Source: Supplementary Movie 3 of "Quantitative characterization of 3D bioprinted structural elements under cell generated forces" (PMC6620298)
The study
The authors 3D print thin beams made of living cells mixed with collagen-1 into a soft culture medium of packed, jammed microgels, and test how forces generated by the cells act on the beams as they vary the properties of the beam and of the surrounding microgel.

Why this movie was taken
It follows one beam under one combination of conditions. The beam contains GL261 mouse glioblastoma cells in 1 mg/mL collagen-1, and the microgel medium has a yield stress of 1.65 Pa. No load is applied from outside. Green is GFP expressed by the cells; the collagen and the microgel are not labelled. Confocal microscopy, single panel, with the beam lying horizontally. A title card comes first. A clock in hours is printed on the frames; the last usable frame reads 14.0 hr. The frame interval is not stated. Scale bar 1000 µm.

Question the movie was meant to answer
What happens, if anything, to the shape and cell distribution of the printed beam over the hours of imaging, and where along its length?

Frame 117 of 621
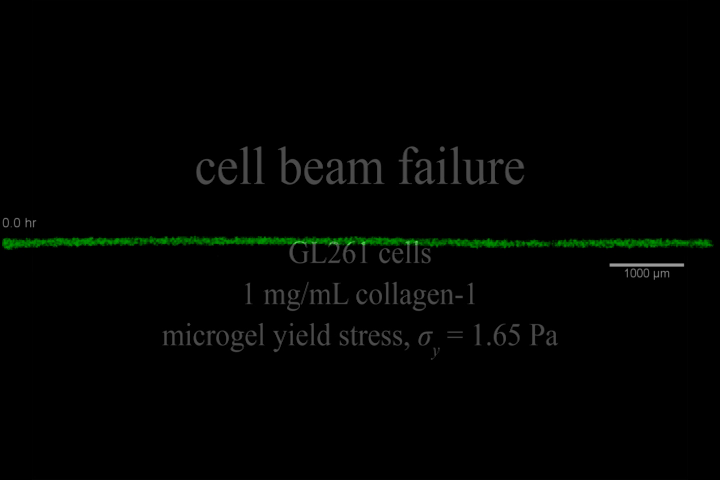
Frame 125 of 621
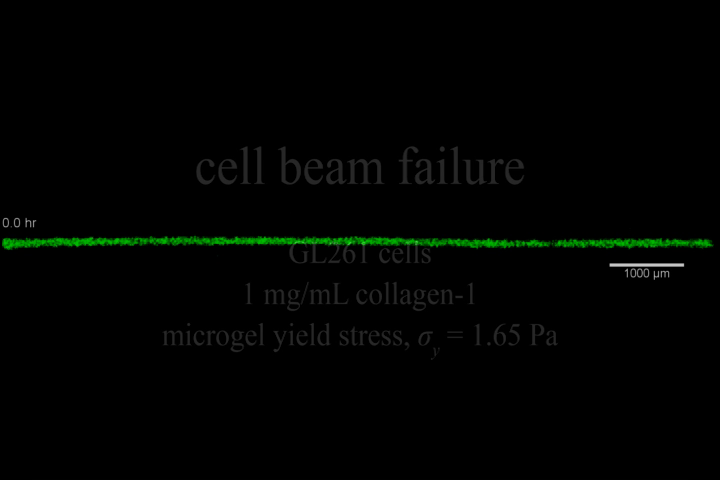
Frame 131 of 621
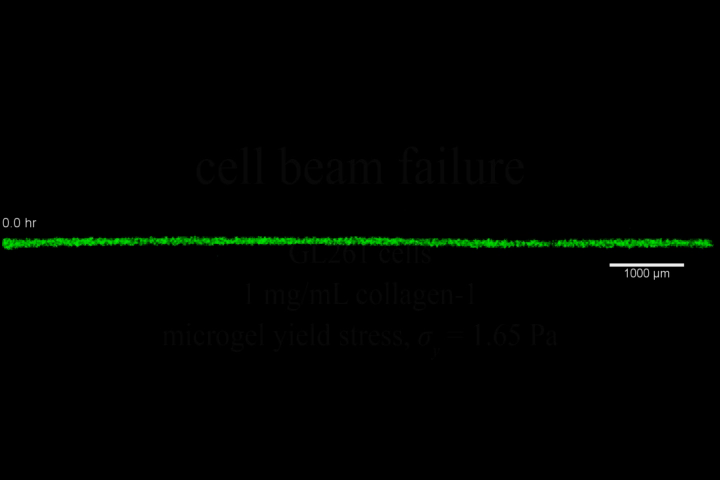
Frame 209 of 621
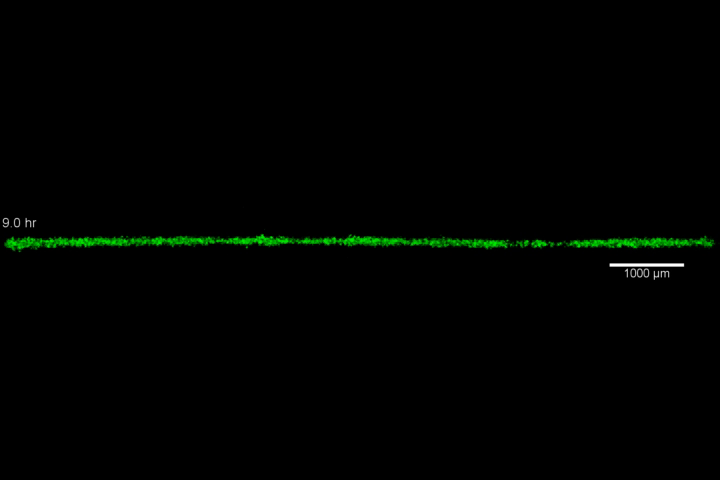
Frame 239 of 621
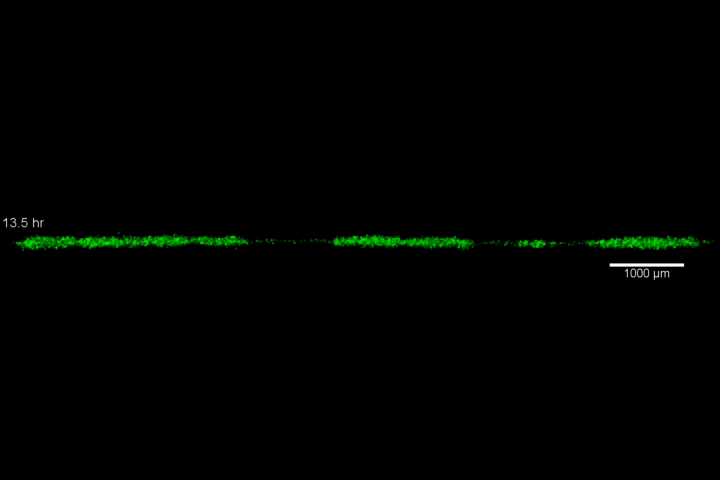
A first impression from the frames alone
The abrupt break forms in an initially continuous region, not at the obvious cell-poor defect. Frames: at 0.0 hr this site carries a continuous, mottled strand with only a faint thin spot, while the cell-poor stretch is already broken. It thins relative to its neighbours over hours, is still continuous at 9.0 hr and is an open gap by 10.5 hr. Established: contractile cells strain and remodel collagen. Inference: neighbouring contraction may load a neck that does not reinforce itself, or a hidden collagen flaw may set the site; the cell-poor stretch may have relaxed early and so carried little tension. Initial cell density would then be a poor predictor of failure.

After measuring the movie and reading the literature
One living beam fails in two different ways
In one printed strand of tumour cells and collagen, the sparsest stretch drew open slowly from about six hours, while a mildly thin spot elsewhere gave way within half an hour at about nine hours, just as nearby pieces of the strand began to shorten faster.

This is one beam, imaged half-hourly, with no view of its collagen and no replicate. What was seen is movement; tension and cause were not measured.

The strand is made of contractile glioma cells in weak collagen, held by a soft yielding medium. The first reader saw an abrupt break in a continuous region rather than at the obvious sparse stretch, and inferred that initial density hardly predicts failure. The abrupt break is real. About 4 mm from the left end, the strand is continuous through 9.0 h and open at 9.5 h, after thinning from 0.67 to 0.45 of typical fluorescence and stretching 8%. Total fluorescence was flat around that time.

The sparse stretch did not escape. It lengthened measurably from about 6.5 h, by 27% before the neck opened, and in the end as much as the neck (983 and 1001 µm). By a brightness threshold, though, its left sub-gap appears only in the same frame as the neck.

Density is a partial guide. Over the whole beam, sparser places stretched more (Spearman -0.54, 22 windows). Inside the denser part it did not choose the site: only one of three similarly thin spots broke, the neck was not the thinnest at 0.0 h, one sparse spot barely stretched, and a spot of near-normal density thinned to about half and survived. The reader's inference is therefore too broad, but has some support there.

The feature worth keeping is the contrast in style. The sparse stretch drew out smoothly. As the neck opened, shortening rose in all five nearer segments measured, for example from 8 to 73 µm/h, one of them weakly, and did not step in the two far ones. Lost restraint on tensed neighbours, reaching perhaps 1-2 mm, is the simplest inference. Against a brief recoil, the rate fell back afterwards in only two of the five; the segment beside the sparse stretch is confounded; and contraction was accelerating elsewhere. The sparse stretch opened on without pause, so whether it carried tension cannot be told.

The source paper reports break-up, models it with an average stress, and shows a broken beam only at 0 and 24 h; I found no order, site or rate of breaks in the text and supplements read. Actomyosin gels under friction show related uneven stress. The other movies show no break-up and cannot test repetition.

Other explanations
A. Reader: initial density is a poor predictor and the break avoids the defect (~20%). For: within the dense part, thinness did not single out the site (1 of 3) and two sites contradict it. Against: the sparse stretch failed as much as the neck, and the whole-beam correlation is -0.54, though the sparse stretch probably contributes much of it.
B. The sparse stretch relaxed early and carried little tension: cannot tell (~45%, not exclusive). It was lengthening 27% before the neck opened, and its opening did not slow after (117, 141, 157 µm/h).
C. A hidden collagen flaw set the neck site: untested (~50% as a contributor); something beyond GFP thinness is needed to explain why 300 and not 417 or 148.
D. General acceleration of contraction about 9 h, coincident with the break rather than caused by it (~20%). For: rates rise through the movie, including 590-680. Against: no step in 2 of 2 far segments.
E. Cells leave the neck while collagen stays whole (~10%). For: a string of cells spans the gap. Against: texture moves in bulk.
F. Imaging artefact (<3%). Total GFP is 704-709 over 7.5-9.5 h, and strain is insensitive to rigid drift. The 0.0-0.5 h brightness fall (796 to 678) remains unexplained but comes well before.

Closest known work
Nearest opened: PMC6620298, the source. Same movie and break-up. Left as new: for this one beam, the time order, the slow and abrupt styles, the ranking of thin spots, and the rate step beside the break.
PMC5007339 (opened): light-activated actomyosin gels under friction, with non-uniform stress, fastest motion at edges, and a model said to recoil if broken. Same general mechanics, different scale and material; no thin-spot-to-break mapping in the passages read.
PMC13511902 (opened by keyword): review of construct failure after printing; nothing on break sites in the passages returned.
PMC5037370, PMC9911700: abstracts only.
Recalled, not opened: Wang et al., PNAS 2013, on necking and failure of microtissues under cell tension; the recalled id PMC3876233 is not in the open collection. It may narrow the novelty further.

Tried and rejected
Failure only at the continuous site: rejected. Neck as uniquely thinnest spot: rejected; it ties with 417 and 148 and is not lowest at 0.0 h. Slowing of the sparse stretch after the neck broke: not seen. Brief recoil in all nearer segments: seen in 2 of 5 only. Density-strain link within x<490 at 6 h: not significant; non-overlapping windows for x<490 alone were not tested. Replicate ranking in Fig. 4a: not attempted, small image and two time points. A crashed neck profile was redone; the Movie 2 gap count was unreliable.

